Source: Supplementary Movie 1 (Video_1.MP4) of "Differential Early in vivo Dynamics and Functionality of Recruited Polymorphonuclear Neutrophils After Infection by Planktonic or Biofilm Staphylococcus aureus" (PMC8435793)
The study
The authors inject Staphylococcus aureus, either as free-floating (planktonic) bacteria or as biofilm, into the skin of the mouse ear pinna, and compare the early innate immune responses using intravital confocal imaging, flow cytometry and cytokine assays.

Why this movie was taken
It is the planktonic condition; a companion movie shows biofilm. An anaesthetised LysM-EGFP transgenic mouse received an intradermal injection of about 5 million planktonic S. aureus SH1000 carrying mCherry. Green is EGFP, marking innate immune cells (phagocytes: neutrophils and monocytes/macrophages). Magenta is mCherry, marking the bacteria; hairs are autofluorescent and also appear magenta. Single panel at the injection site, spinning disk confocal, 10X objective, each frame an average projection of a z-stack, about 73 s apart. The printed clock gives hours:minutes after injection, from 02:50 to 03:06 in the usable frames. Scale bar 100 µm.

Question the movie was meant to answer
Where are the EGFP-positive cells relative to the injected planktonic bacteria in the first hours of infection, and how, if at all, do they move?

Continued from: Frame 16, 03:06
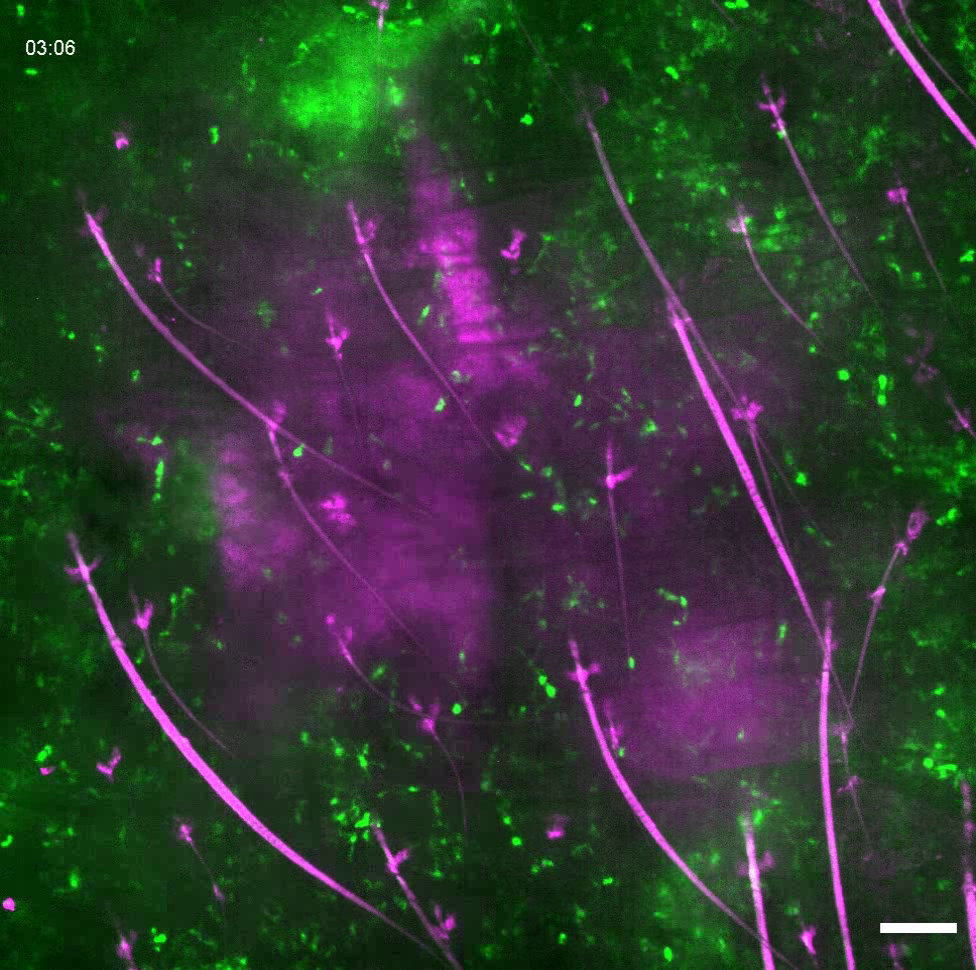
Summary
In infected skin generally, bacterial products and tissue signals draw neutrophils, then monocytes, out of venules to crawl through collagen and engulf microbes. By 02:50, LysM-EGFP phagocytes already lie around the planktonic *S. aureus*, sparsely within the mCherry haze and densely at the streak's end, so their arrival was missed. Through 03:06 most phagocytes, inside and outside the deposit, stay nearly in place, including two in the deposit carrying both signals. A minority crawl at roughly 3–10 µm per minute, some for 50–100 µm. One moves steadily away from the dense mass along the streak's flank, one rounds the streak's tip and joins the mass by 03:02, and one line of movement below the deposit heads inward from 02:51 to 03:06 without reaching the bacteria. One rounded cell beside the deposit stretches by 02:57, then moves its bulk forward, leaving a thin strand. A group along the same side rearranges into a line by 03:02. No wave enters the deposit, and the dense mass does not grow. General EGFP brightness stays level. The deposit's mCherry falls by over a third after 02:51 while keeping its pattern, and hair autofluorescence falls by only about 7%. Bleaching of mCherry could explain this, so bacterial killing cannot be inferred. Some straight deposit borders may be tiling effects, making its true edge uncertain.

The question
Phagocytes surround the planktonic bacteria and also lie among them, with more cells in the surrounding dermis and a dense mass at the streak's end (all frames). Most hold position; a minority crawl or change shape, mainly outside (compare 02:53, 02:57, 03:02 and 03:06). Outside, about as many crawlers move away from the bacteria as toward them. The inward run below the deposit, clearest from 03:02 to 03:06, does not establish chemotaxis. The movie answers the question partly. It shows distribution and local motility clearly, but covers only about sixteen minutes, starts after recruitment began, and projects depth into one plane. Uptake, killing and the origin of the cells remain unresolved.

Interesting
1. The longest crawls are outside the dense bacteria, but stillness is common on both sides: about 15% of tracked EGFP-positive features inside and 17% outside shifted by more than 15 µm. One cell inside the smaller patch's corner travels about 50 µm. Contact with planktonic *S. aureus* slows phagocytes in this ear model (PMC6990489), but this movie alone does not show a clear difference. Resident cells or toxin injury could also explain still cells. Confidence in a contrast is low. Tracking in 3D with a death dye and toxin-deficient *S. aureus* would test this.

2. The two double-signal cells look less strongly mCherry-positive by 03:06. They lose about the same fraction as the bacteria around them, so bleaching is more likely than degradation of engulfed bacteria. Confidence that anything was digested is low. High-magnification z-stacks, a bleaching control and a phagosome pH reporter would separate these.

3. Branched EGFP-positive forms far to the side of the deposit keep their positions from 02:50 to 03:06, unlike compact neighbours that change shape. They may be resident macrophages, or clusters of several cells. Persistence is fairly certain, identity is not. Ly6G, CD206 and F4/80 staining, or imaging before injection, would identify them.

